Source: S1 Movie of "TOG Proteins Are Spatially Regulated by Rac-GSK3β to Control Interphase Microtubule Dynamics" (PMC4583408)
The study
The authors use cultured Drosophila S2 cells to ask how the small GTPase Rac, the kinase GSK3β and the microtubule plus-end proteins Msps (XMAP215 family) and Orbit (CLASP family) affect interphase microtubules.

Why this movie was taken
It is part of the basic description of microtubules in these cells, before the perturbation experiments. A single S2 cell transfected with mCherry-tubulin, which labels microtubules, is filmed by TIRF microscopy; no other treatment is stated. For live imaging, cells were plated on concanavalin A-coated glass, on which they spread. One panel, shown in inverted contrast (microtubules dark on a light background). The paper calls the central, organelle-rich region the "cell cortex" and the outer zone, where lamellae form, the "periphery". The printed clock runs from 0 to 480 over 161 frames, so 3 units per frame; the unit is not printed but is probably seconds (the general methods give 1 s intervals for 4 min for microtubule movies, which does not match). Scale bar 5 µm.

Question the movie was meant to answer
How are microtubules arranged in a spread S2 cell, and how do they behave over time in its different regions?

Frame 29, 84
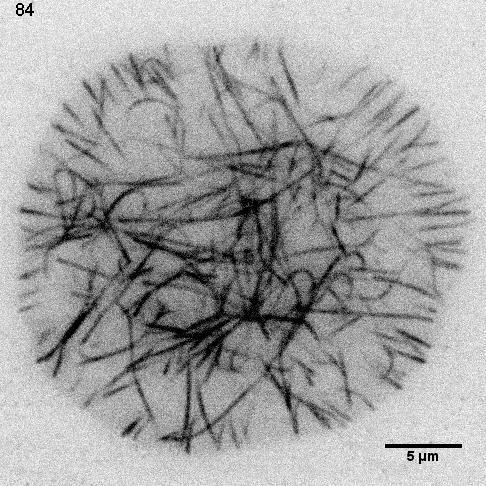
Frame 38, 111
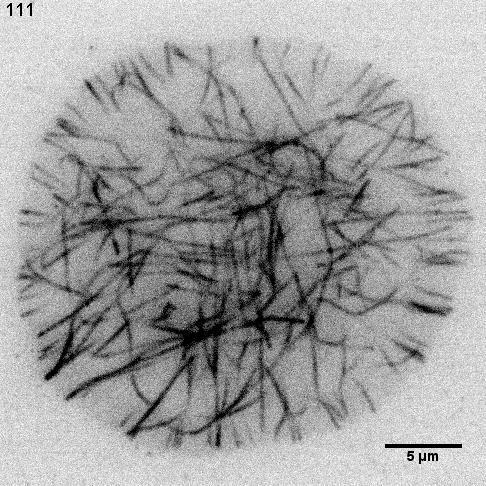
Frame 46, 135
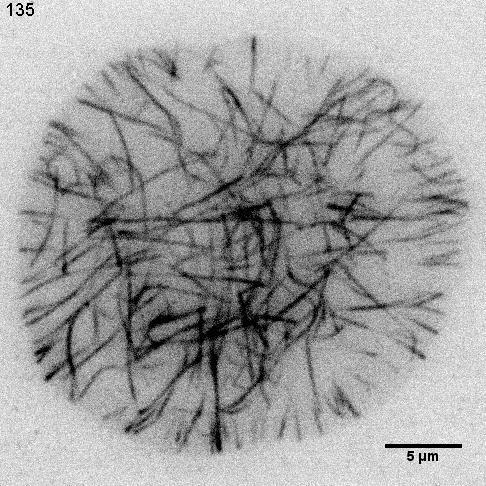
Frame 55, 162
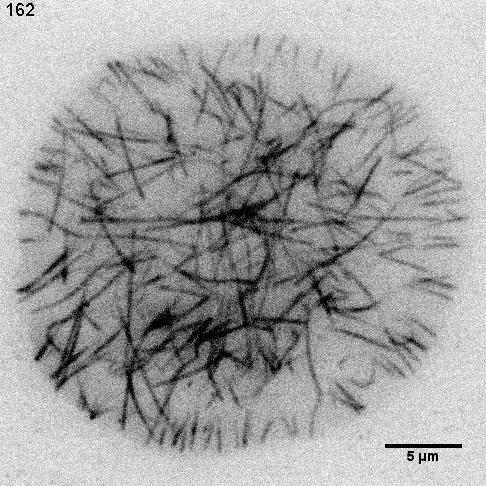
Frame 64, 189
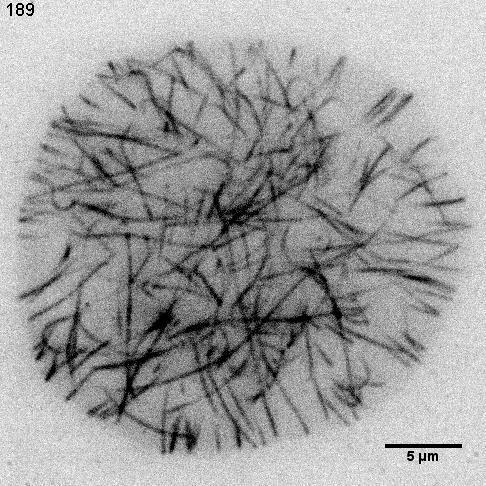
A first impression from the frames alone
The lower-left store arises at the site of the earlier microtubule-free gap and stays pinned there. Seen: a short, hooked, dark bundle lies on the gap's lower-left rim by about 57-84. Short thick pieces occupy the gap at 96-111, a compact clump is there at 123, thick short bundles at 150-177, and the dense knot at 204-234. The later wedge (336) and node (387-480) stay within roughly 1-2 µm of this place, although their bundles change direction repeatedly. The notes date the store from about 207 and do not link it to the gap. Inference: a fixed local object (an organelle that moved, a Golgi fragment, a nucleation or minus-end anchoring site, or a cortical crosslinker patch) may set the position. A freely self-organised, motor-driven knot would be expected to drift.

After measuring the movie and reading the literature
Microtubule clump splays but its spot stays dense
In one fly cell, a compact clump of microtubules holds almost still for about two minutes and then splays apart, yet its old spot stays richer in microtubules than most of the cell; what holds it there was not tested, and other spots in the same cell hold still as well.

The evidence is one clump in one cell, with tubulin as the only label, so what holds it in place is untested. The reader's two claims, that a microtubule store arises where a rounded gap had been and that it stays pinned to the end, are each partly right.

The gap's lower-left rim carries a hooked bundle, short pieces follow, and a compact body lies inside the former gap by frame 42. Tracking backward joins these to about frame 22 but not before, and density at the spot is ordinary at frames 13-19 with a dip near 36.

From frame 40 to 83 the clump is remarkably still: 44 consecutive frames in the top 3% of local density, and an excursion of 0.37 µm over 35 frames against a median of 2.06 µm for other peaks. Its arms lengthen and shorten between frames. It then splays into separate bundles at frames 82-90, and tracks begun late leave by microns. So no single object is followed to frame 161. The wedge at frame 113 is 3-4 µm away and the last node's peaks are 1.1 and 2.8 µm away.

A further test went partly against my first, more dismissive reading. Defining the spot from frames 39-83 only and measuring frames 94-161, its mean density ranks 0.986 in the cell, and a local peak, the sixth strongest, lies about 0.15 µm away. It did best of 8 foci after their runs. But it is in the top 3% only 29% of the time, and against its own surroundings it ranks 0.94, behind two other foci. Five of 8 foci stay dense against their surroundings, 3 do not, and some are neighbours. Lingering density is thus not special to this spot, and the lower-left region is rich overall.

Nor is stillness special: 4 other sites hold density longer, and the one other movie measured has equally still spots.

The gap does not visibly exclude tubulin haze, which gives an organelle no support without ruling one out. A fixed anchor, a slowly turning-over crosslinked knot and regional richness all remain possible; the idea that a self-organised knot must drift is not established.

The paper does not report it. The nearest paper opened describes Patronin foci in the oocyte; S2 sliding is known. What remains is a modest description, to be settled by co-imaging Patronin, gamma-tubulin and Golgi over many foci.

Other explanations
1. A fixed local object keeps the site through f161 (about 0.25). For: excursion in the lowest 1-2%, later local peak about 0.15 µm from the old spot, best of 8 foci after its run. Against: intermittent (top 3% in 29% of later frames), splaying, wedge and node 1-4 µm away, no marker.
2. No site memory, only a generally microtubule-rich lower-left region (about 0.3, overlapping the main reading). For: ring mean 36.9 against cell mean 29.3; whole-cell density maps correlate over time at r = 0.23-0.49. Against: the spot (55.7) exceeds its ring, rank 0.94.
3. An organelle filled the gap and left a nucleation site (about 0.1). The low-percentile haze in the gap (118-122 at f1-25) matches the central region (112-125) and exceeds the periphery (82-89), so tubulin haze is not visibly excluded. An organelle above the imaged layer is not ruled out.
4. Artefact of drift, focus or tracker locking (under 0.05 for f40-83): the same tracker follows other peaks over microns, and a fixed-window measure agrees.
The premise that a self-organised knot must drift is not established: a crosslinked knot in crowded cytoplasm could also stay.

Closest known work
PMC4943857 (opened), nearest: Shot/Patronin cortical foci in the fly oocyte act as non-centrosomal organising centres without detectable gamma-tubulin; it cites Goodwin and Vale 2010 for Patronin in S2 cells. Same: fixed cortical foci organising fly microtubules. Different: oocyte with markers; no clump that splays. Left as new: only the description, in 1 S2 cell, of a clump that splays while its spot stays dense.
PMC7021487 (opened): kinesin-1 slides interphase microtubules in S2 cells and Pavarotti restrains it; bulk measure, no foci.
PMC4113106 (opened): review; fly Golgi stacks are dispersed, and Golgi outposts in fly neurons nucleate microtubules. A candidate anchor, not shown for this case.
PMC9307276 (not opened, abstract): pericentriolar proteins cluster into one compact centre after centriole loss.

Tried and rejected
A unique hub from the whole-movie mean: the spot's peak (47.2) is equalled elsewhere (46.9, 45.5, 44.7). Tracker continuity to f161: starts at f22, f42 and f76 all end on a brighter neighbour near (119,363). Organelle exclusion from the gap: not seen. My earlier verdict that later density was only a mild excess: revised after checks, which favour the spot more. Literature: ten searches (19-25, 31-33) did not return the Rogers 2008 or Goodwin and Vale 2010 papers, so S2-specific prior work may be missed.

